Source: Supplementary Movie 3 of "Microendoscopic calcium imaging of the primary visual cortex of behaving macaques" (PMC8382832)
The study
The authors inject an AAV carrying the calcium indicator GCaMP6s (CaMKIIα promoter) into the primary visual cortex (V1) of Japanese macaques, implant a 1 mm wide prism lens, and image through a head-mounted miniature one-photon microscope while the awake, head-fixed monkey fixates a central point.

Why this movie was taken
It is a representative session; the opening card reads Monkey O, Right V1 (the supplement's list names another monkey for this number, but card and main text agree). Left panel: spatially filtered recording. Right panel: Delta F/F0, fluorescence change relative to baseline, brighter when calcium rises. Inset at top: the striped Gabor patch stimulus. In the task, patches of six orientations were shown in turn for 300 ms at one fixed peripheral position, with about 4 s between trials. Acquired at 6–10 frames per second, played at 4x speed; no clock or scale bar seen in the frames supplied.

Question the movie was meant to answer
What fluorescence changes, if any, are visible through the lens during the session, where in the field, and how do they relate to the stimulus?

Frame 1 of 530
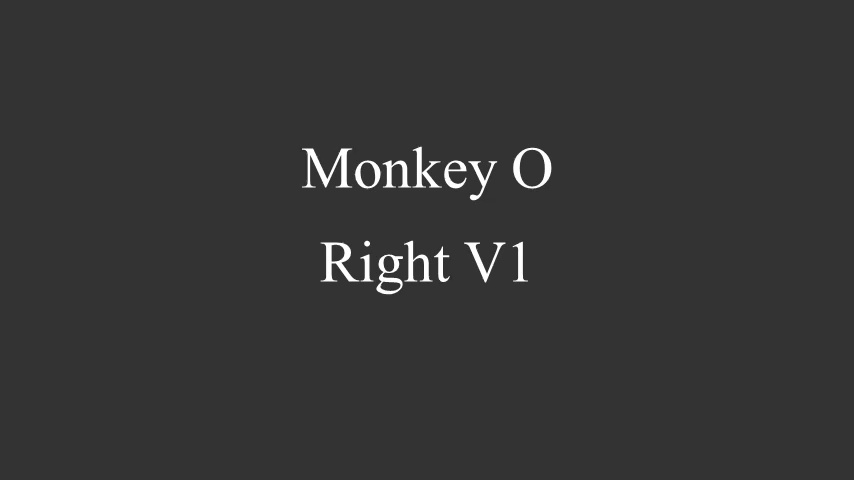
The system is a patch of primary visual cortex in the right hemisphere of an awake macaque, where neurons receive retinal signals by way of the thalamus and represent the left half of the visual field. Each V1 neuron responds to a small region of that field, and many prefer edges of one orientation; in macaques, neighbours with similar preference are grouped into columns. The CaMKIIα promoter should restrict GCaMP6s largely to excitatory neurons. When such a cell fires, voltage-gated channels admit calcium, which binds the sensor and brightens it; in other work GCaMP6s rises over a few hundred milliseconds and fades over a second or more, so it reports spiking slowly and indirectly.

The experiment asks whether briefly flashed Gabor patches drive calcium rises in cells beside the implanted prism, and whether different orientations recruit different cells. Steady fixation matters because it holds the patch at one retinal position. One-photon light also gathers out-of-focus fluorescence from neuropil, so compact, repeatable transients will be the best evidence for single cells.

The cortex's state is not yet known: this frame is only the title card naming Monkey O, Right V1, with no tissue, fluorescence or stimulus shown.

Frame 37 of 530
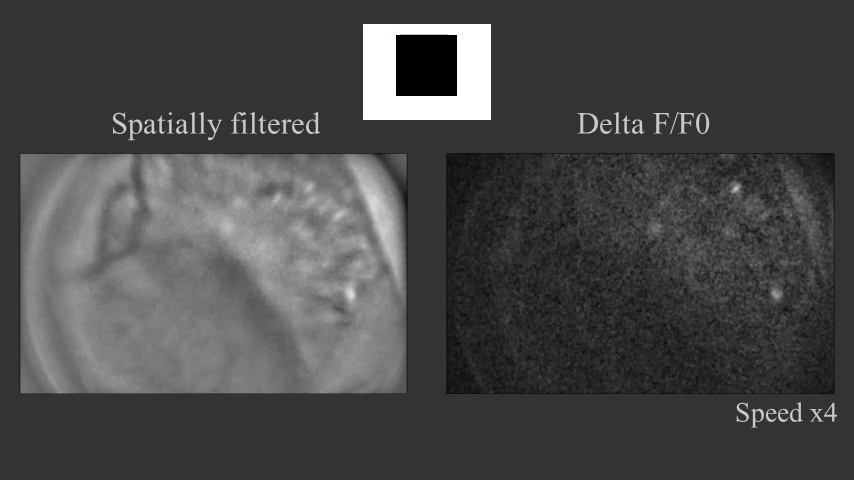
A few V1 neurons already carry raised calcium while the inset shows only a blank dark square, with no Gabor on. Two compact spots stand out in Delta F/F0, both in the granular tissue on one side of the field. The upper one is brightest at the start and is already fading, as expected if its firing has stopped and GCaMP6s is releasing calcium; the lower one falls only slightly. A fainter spot near the middle of the field, on the border of the granular tissue, is present from the start and holds steady.

The spots are probably cell bodies still holding calcium from earlier or ongoing spikes. Without a patch visible, the drive could be spontaneous firing, recurrent input, small eye movements or a response to an earlier trial; these frames cannot separate them.

Dark branching lines opposite the granular zone are probably blood vessels, where haemoglobin absorbs light. The large smooth area stays quiet, perhaps because it holds few labelled cells or lies out of focus, so its silence does not prove inactive cortex.

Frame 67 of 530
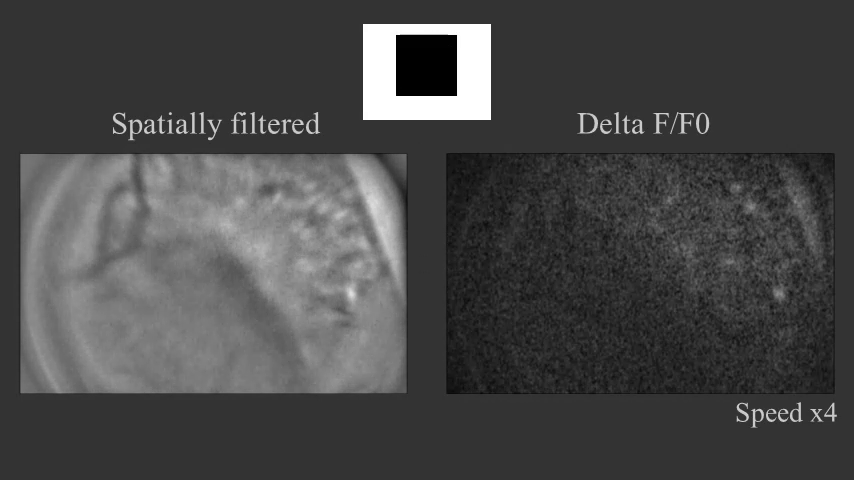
V1 responds to the first Gabor, with horizontal stripes, mainly as a pooled rise. The granular tissue and its border near the middle of the field begin to brighten about three movie frames after the patch appears, peak as it goes off, and fade only partly by the end. This lag and slow fall fit GCaMP6s in many driven cells and neuropil. The faint spot on the border sharpens with the rise and then sinks back within about a dozen frames, so it may be a driven neuron, or only a bright part of the pooled signal.

Vessels and the dark band beside the border dim as the tissue brightens, while the bright lens rim rises. The whole picture gains contrast without shifting sideways, so brighter labelled tissue explains the change better than movement; in this filtered recording, dark structures fall when their surroundings rise.

The upper bright cell had lost most of its signal before the patch, independently of this stimulus. The lower one stays bright throughout with a slow decline, showing no clear link to the patch. Well after offset, a spot beside the upper cell brightens, probably a neighbour firing late or spontaneously. One trial cannot establish orientation preference.

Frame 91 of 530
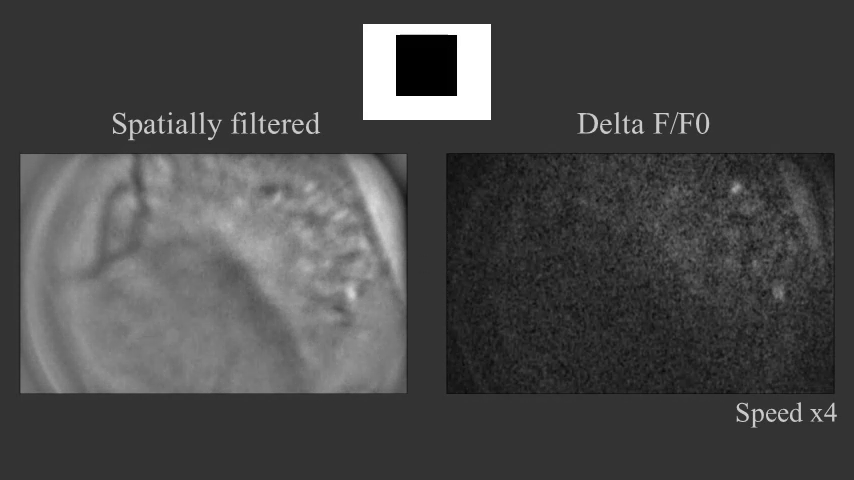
V1 tissue responds to the second Gabor, now with oblique stripes, again mainly as a pooled calcium rise. The granular tissue and its border brighten from about three frames after the patch appears, stay raised just after it goes off, then fade. The rise repeats the timing and pattern seen with the horizontal patch, which makes visual drive to many out-of-focus cells and neuropil more likely. The lens rim brightens and the vessels dim together with it, as if labelled tissue simply became brighter; the tissue itself does not visibly shift, so movement is a weak explanation. In other work with miniature microscopes, neuropil contamination likewise affected single-cell signals (PMC6448874).

One compact cell in the upper granular tissue brightens sharply only near the end, well after offset and as the diffuse signal weakens. It is the cell that faded before the first patch. That delay makes a direct response to the flash less likely than spontaneous or recurrent firing, though a late visual response is possible. The lower cell stays bright throughout, again showing no clear link to the patch. With one presentation of each orientation, neither cell's tuning can be judged.

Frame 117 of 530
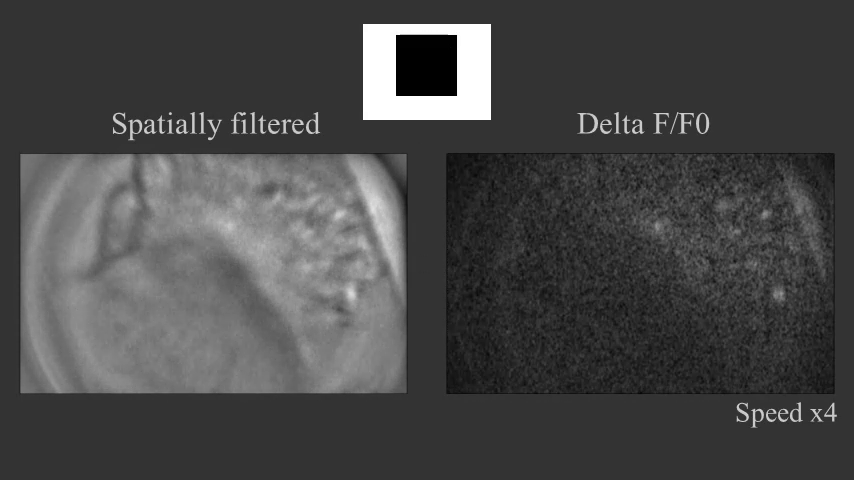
V1's third Gabor, with steep oblique stripes, evokes the strongest response so far, and the first in which compact, probably neuronal, signals follow a patch closely. While the patch is still on, the spot on the border near the middle of the field jumps above its surroundings, and several spots in the upper and middle granular tissue brighten with it. They share the onset of the pooled rise, about three frames after the patch appears, and stand out beyond the haze. They are probably driven cell bodies. As the haze recedes, the border spot stays bright longest, as expected for GCaMP6s after a burst of spikes.

The stronger rise could mean that many cells here prefer this orientation, though one trial could also reflect attention or brain state.

The upper cell that lit late after the second patch fades to background over this interval, so its transient ended without new drive. The lower spot dims slightly after offset and partly recovers, so it is not perfectly steady. The lens rim brightens and vessels dim with the tissue, without a visible shift, so neither needs movement to explain it.

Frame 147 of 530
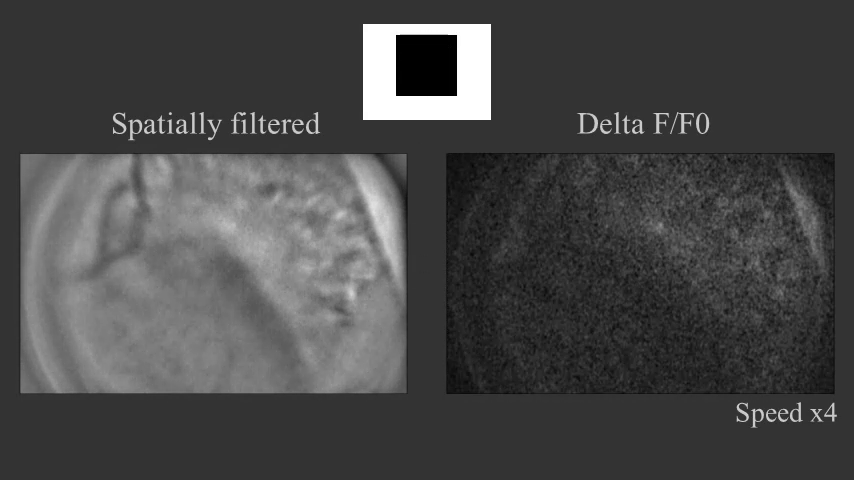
V1's third response dies away before the fourth Gabor, now with vertical stripes, evokes another pooled rise. Over the blank period the border cell near the middle of the field and the small spots in the upper granular tissue lose much of their brightness, as expected if firing slowed and calcium was cleared. The granular tissue and its border then brighten again from about three frames after the vertical patch appears and stay raised after it goes off, the delay seen on every trial so far.

A faint spot returns at the same place on the border. It follows several orientations but stood out most after the steep oblique patch, so it may be one visually driven cell with broad tuning, though single trials cannot show this.

The lower spot, bright through the blank period, weakens after the patch and is nearly lost by the end, while the tissue around it brightens. Its calcium may have fallen. The lens rim brightens and the vessels themselves dim as the tissue between them rises, so the pooled signal looks like a gain in labelled tissue; a shift of the tissue is not apparent.

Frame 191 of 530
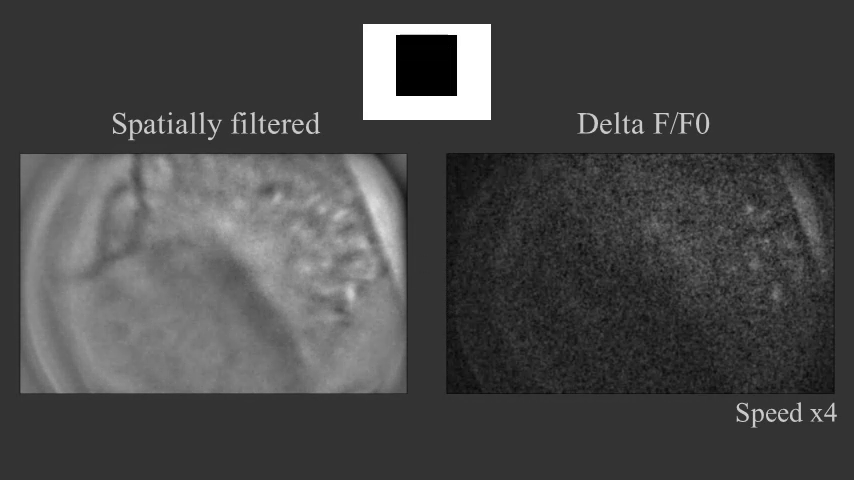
V1's pooled response to the vertical patch fades, then a fifth Gabor, steep oblique stripes leaning the opposite way from the earlier steep patch, evokes another. Before it, the border cell near the middle of the field outlasts the haze and stands out most clearly partway through the blank period, then dims slowly. Its late persistence could reflect recurrent or spontaneous firing as well as drive.

The lower spot recovers gradually and is bright before and just after the fifth patch, so its earlier loss was temporary and it does not fade with every pooled rise. Simple suppression by stimulation is therefore less likely.

The granular tissue and border brighten from about three frames after the patch appears, together with the lens rim, while vessels dim, and then begin to fade. A compact spot midway up the granular tissue brightens with this rise and remains at the end; another sharpens above it later. They are probably separate cells, the first perhaps driven by the patch, the second more likely firing later. One trial cannot assign either an orientation.

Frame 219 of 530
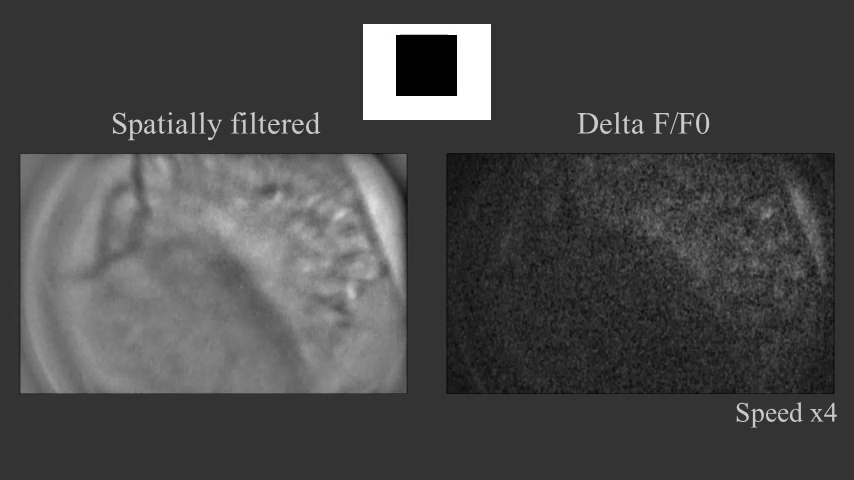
V1's pooled signal rises twice, but only the second rise follows a Gabor. The first builds over a blank screen about a dozen frames after the previous patch and fades before the next, with no flash in between. It is therefore spontaneous, recurrent or linked to something unseen, such as an eye movement. A patch with shallow oblique stripes then appears; the border brightens within about three frames, peaks just after offset and weakens. The first rise builds more slowly than this, which helps separate it from the patch-driven one.

Both rises share nearly the same pattern: labelled tissue and lens rim brighten, vessels and the dark band beside the border dim. The tissue does not visibly shift, so a pooled rise in fluorescence fits better than movement in both cases.

The lower spot fades through the first rise and does not clearly return, so its calcium may have fallen. A compact cell in the upper granular tissue is brightest during the first rise, fades, and brightens again only modestly after the patch. It is probably a neighbour of the cell that lit earlier, and its strongest firing here was not stimulus-locked.

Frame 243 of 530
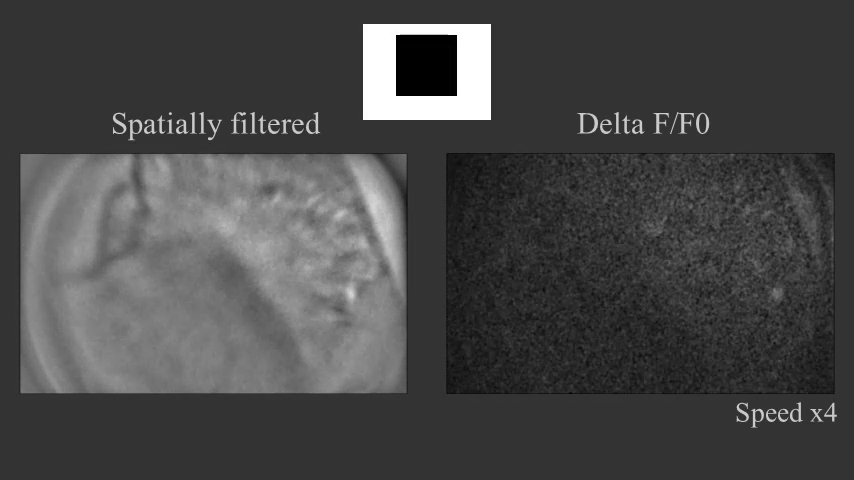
V1's pooled calcium signal drains away after the oblique patch, and with the screen blank, individual sites go separate ways. The upper cell stays bright at first, then breaks up into the background as the haze recedes, as expected if its firing stopped and GCaMP6s released calcium.

The lower spot does the opposite: it re-emerges while the upper cell is still visible, strengthens and then holds steady. Simple brightening or dimming of the whole field cannot explain both. The lower spot faded after some patches, notably the vertical one, but brightened with the fifth, so it has no fixed relation to stimulation. The tissue shows no shift large enough to carry it in and out of view, so it is more probably a neuron whose firing varies largely independently of the patches.

A faint spot also reappears on the granular tissue's border near the middle of the field, probably the cell seen after earlier patches. Here it stands out well after offset, with no new stimulus, and is barely above noise.

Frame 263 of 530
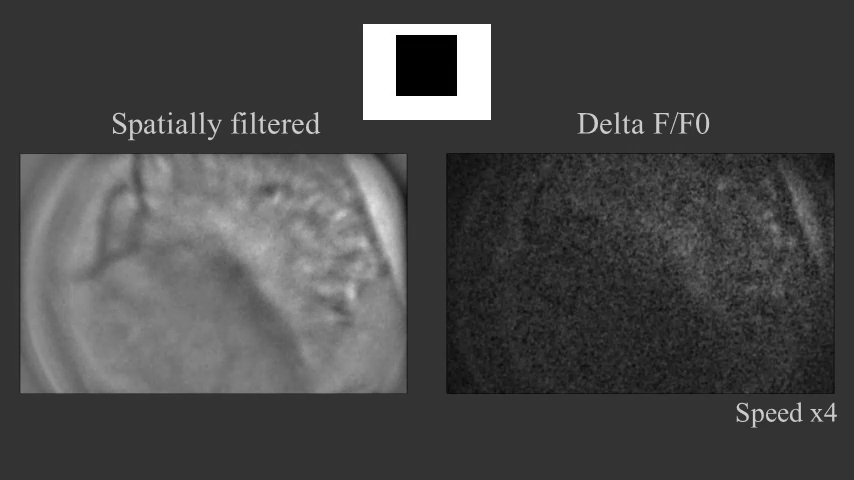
V1 receives horizontal stripes for a second time, and its pooled signal rises again. The granular tissue and its border start to brighten with the patch still on and stay raised through much of this interval, a delay and persistence that fit GCaMP6s. Every orientation has now evoked nearly the same pattern, so the haze probably sums many out-of-focus cells and neuropil with mixed preferences. The lens rim brightens and vessels dim in step, as expected if labelled tissue grows brighter; no tissue shift accompanies it.

The lower spot holds steady until the patch, then weakens and is almost lost by the end. It stayed bright through the first horizontal patch, so its dimming is not a consistent response to this orientation, and a variable brain state fits better.

A compact spot at the outer edge of the granular tissue brightens after offset and stays up. It also rose modestly after the first horizontal patch, so it could be a driven cell, but it has risen after other orientations too. The border spot follows the pooled rise on both horizontal trials without standing far above it.

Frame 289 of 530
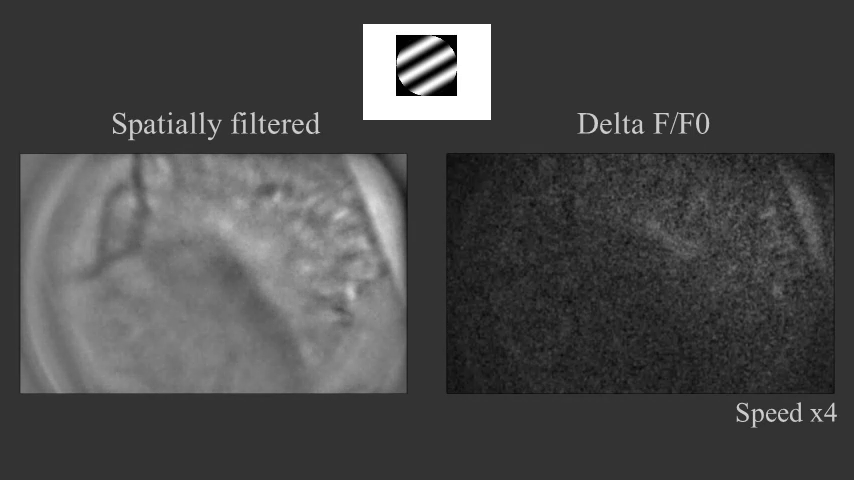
V1's pooled signal from the second horizontal patch drains away over the blank period, as expected once firing falls and GCaMP6s releases calcium. Two or three small spots toward the outer edge of the granular tissue stand out as the haze recedes. The brightest holds for about 25 frames before weakening, long enough to suggest continued firing after the population signal has gone. The lower spot returns slowly and stays visible through the blank.

When an oblique patch appears, the border near the middle of the field brightens about three frames later, first as a narrow streak. This is the delay seen after earlier patches, so the streak is probably the start of another visually driven calcium rise. It is not an early artefact: before the patch this border was at its lowest, and the vessels and the dark band beside it dim as it rises. A sideways shift of the tissue edge is not apparent. What the pooled rise contains, cell bodies or neuropil, cannot yet be told.

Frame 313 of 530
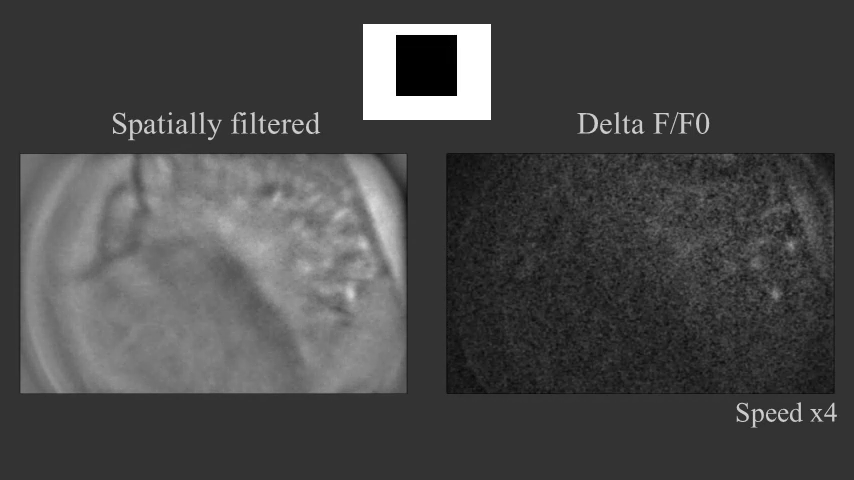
V1 now gives the movie's clearest group of cell-like signals so far. After the oblique patch disappears, the narrow streak on the border spreads into a diffuse glow, and several compact spots emerge across the middle and lower granular tissue. At least three remain distinct at the end, after the glow has weakened. They probably mark neighbouring neurons whose GCaMP6s holds calcium from bursts of spikes. The brightest lies at the outer edge of the granular tissue, at the site already active before this patch. It dipped, then climbed to its peak some 20 frames after onset, much later than the pooled rise. That delay suits recurrent or spontaneous firing at least as well as a visual response, and one trial cannot separate them.

The lower spot strengthens while the border glow is still up and stays bright. Together with its mixed behaviour after earlier patches, this makes simple suppression by stimulation unlikely.

The lens rim rises and falls with the pooled tissue signal, while the spots persist as it falls. They therefore carry activity of their own rather than a share of the haze.

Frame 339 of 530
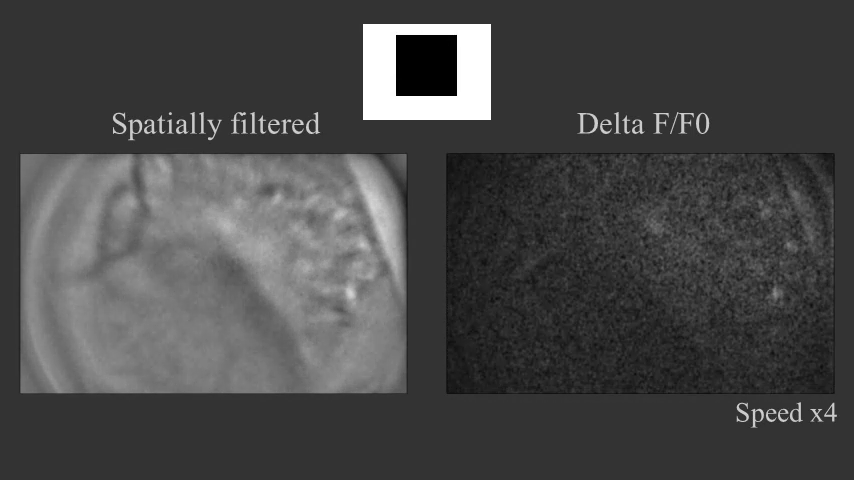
V1's group of active cells weakens before the next patch, as expected if their burst ended and GCaMP6s released its calcium; the lower spot stays distinct. Steep oblique stripes then evoke one of the strongest responses so far. The granular tissue and its border are near baseline as the patch appears, then brighten steeply from about three frames later, while it is still on. Vessels and the dark band beside the border dim and the lens rim brightens, the pattern of a gain in labelled tissue without visible movement. The lower spot loses a little brightness against the haze, then recovers.

The border cell and compact spots in the upper granular tissue jump well above their surroundings. The same sites gave their largest responses after the earlier patch of this orientation. That repeat is the best evidence so far for visually driven cells, and it suggests that they respond best to this orientation, though they also respond weakly to others and two trials are few.

The rim falls back first, while the border and spots fade more slowly, as expected for calcium in neurons. By the end the upper spots have weakened and a compact spot remains on the border.

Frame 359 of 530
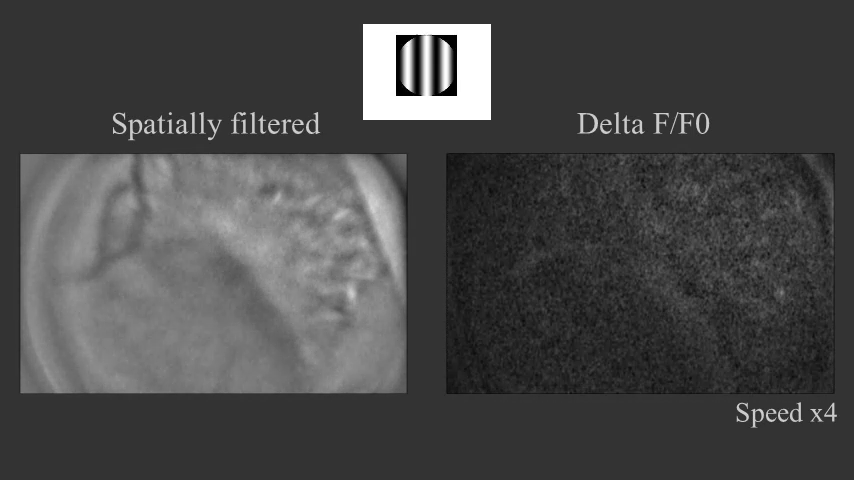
V1's response to the steep oblique patch subsides over the blank period, but the fall now carries labelled tissue below its earlier resting level. The border cell near the middle of the field loses its contrast, while the lower spot stays visible, so the two do not follow one shared decay.

As the granular tissue and its border dim, vessel outlines and the dark band beside the border begin to brighten, all before vertical stripes appear for the second time. Vessels contain no indicator; in this filtered recording they should look relatively brighter when the labelled tissue around them loses fluorescence. The fall could reflect lower resting calcium, a change in the animal's state, or less light entering or leaving the tissue. The frames cannot choose, but it cannot be credited to a patch that had not appeared.

A brief sideways movement does occur in the blank period, about eight frames before the patch: the lower spot turns into a paired bright and dark edge, then settles back dimmer. Its apparent loss there is therefore largely displacement rather than falling calcium. No response to the vertical patch can yet be judged, because it has only just come on.

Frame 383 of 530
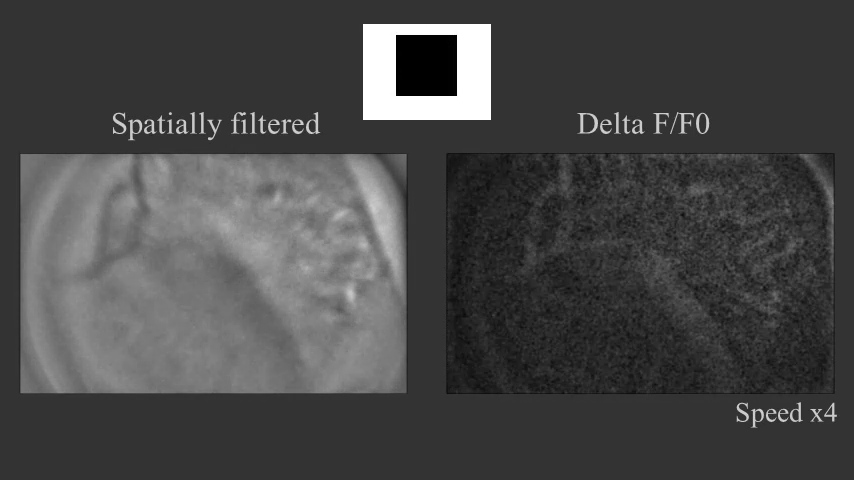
V1 shows no clear pooled rise after the second vertical patch, unlike every earlier trial. Labelled tissue instead continues to lose fluorescence. A pause in that fall just after the patch may hide a weak response, and a compact spot in the middle granular tissue does brighten within about five frames, perhaps a driven cell. The brightening that dominates Delta F/F0 lies in the branching vessels and in the dark curved band beside the granular tissue's border, not in the labelled border itself, which dims.

This pattern is nearly the reverse of the earlier patch responses: bright tissue falls, dark structures rise. The change is proportional across the field, by roughly a fifth of the tissue's contrast, with little shift or blur, so movement and defocus are poor explanations. Lower resting calcium, a change of state or light absorption by blood, or less excitation light remain possible. The curved streaks in the upper granular tissue are probably the dark gaps between bright granules, rising for the same reason.

No separate border cell is resolved, and the lower spot does not clearly recover.

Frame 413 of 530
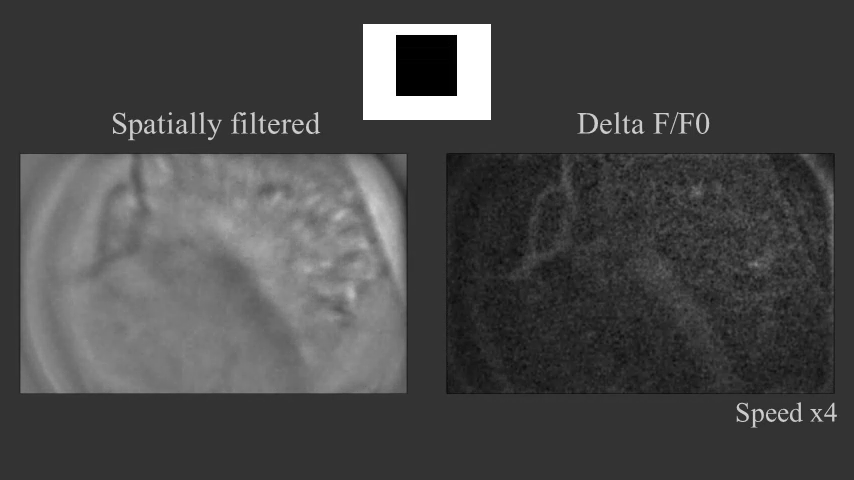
V1 responds again to the next patch, steep oblique stripes leaning the opposite way from the earlier steep ones, although the response is easily misread. Labelled tissue, including the border, brightens from about three frames after the patch appears and then fades. The vessels and the dark curved band beside the border, which now dominate Delta F/F0, do the opposite: they weaken as the tissue rises and strengthen again by the end. Their course is therefore an inverse trace of the pooled response, riding on tissue that remains dimmer than in the first part of the session.

A compact spot in the middle granular tissue lights steeply with the patch on, peaks just after offset and decays slowly through the rest of the interval. Its speed and slow fall fit a GCaMP6s transient in one driven neuron. The same site rose after the earlier patch of this orientation, which supports visual drive and perhaps a preference, though two trials are few.

The spot in the upper tissue that precedes the patch lies over a dark structure and behaves like the vessels, so it is probably not a cell.

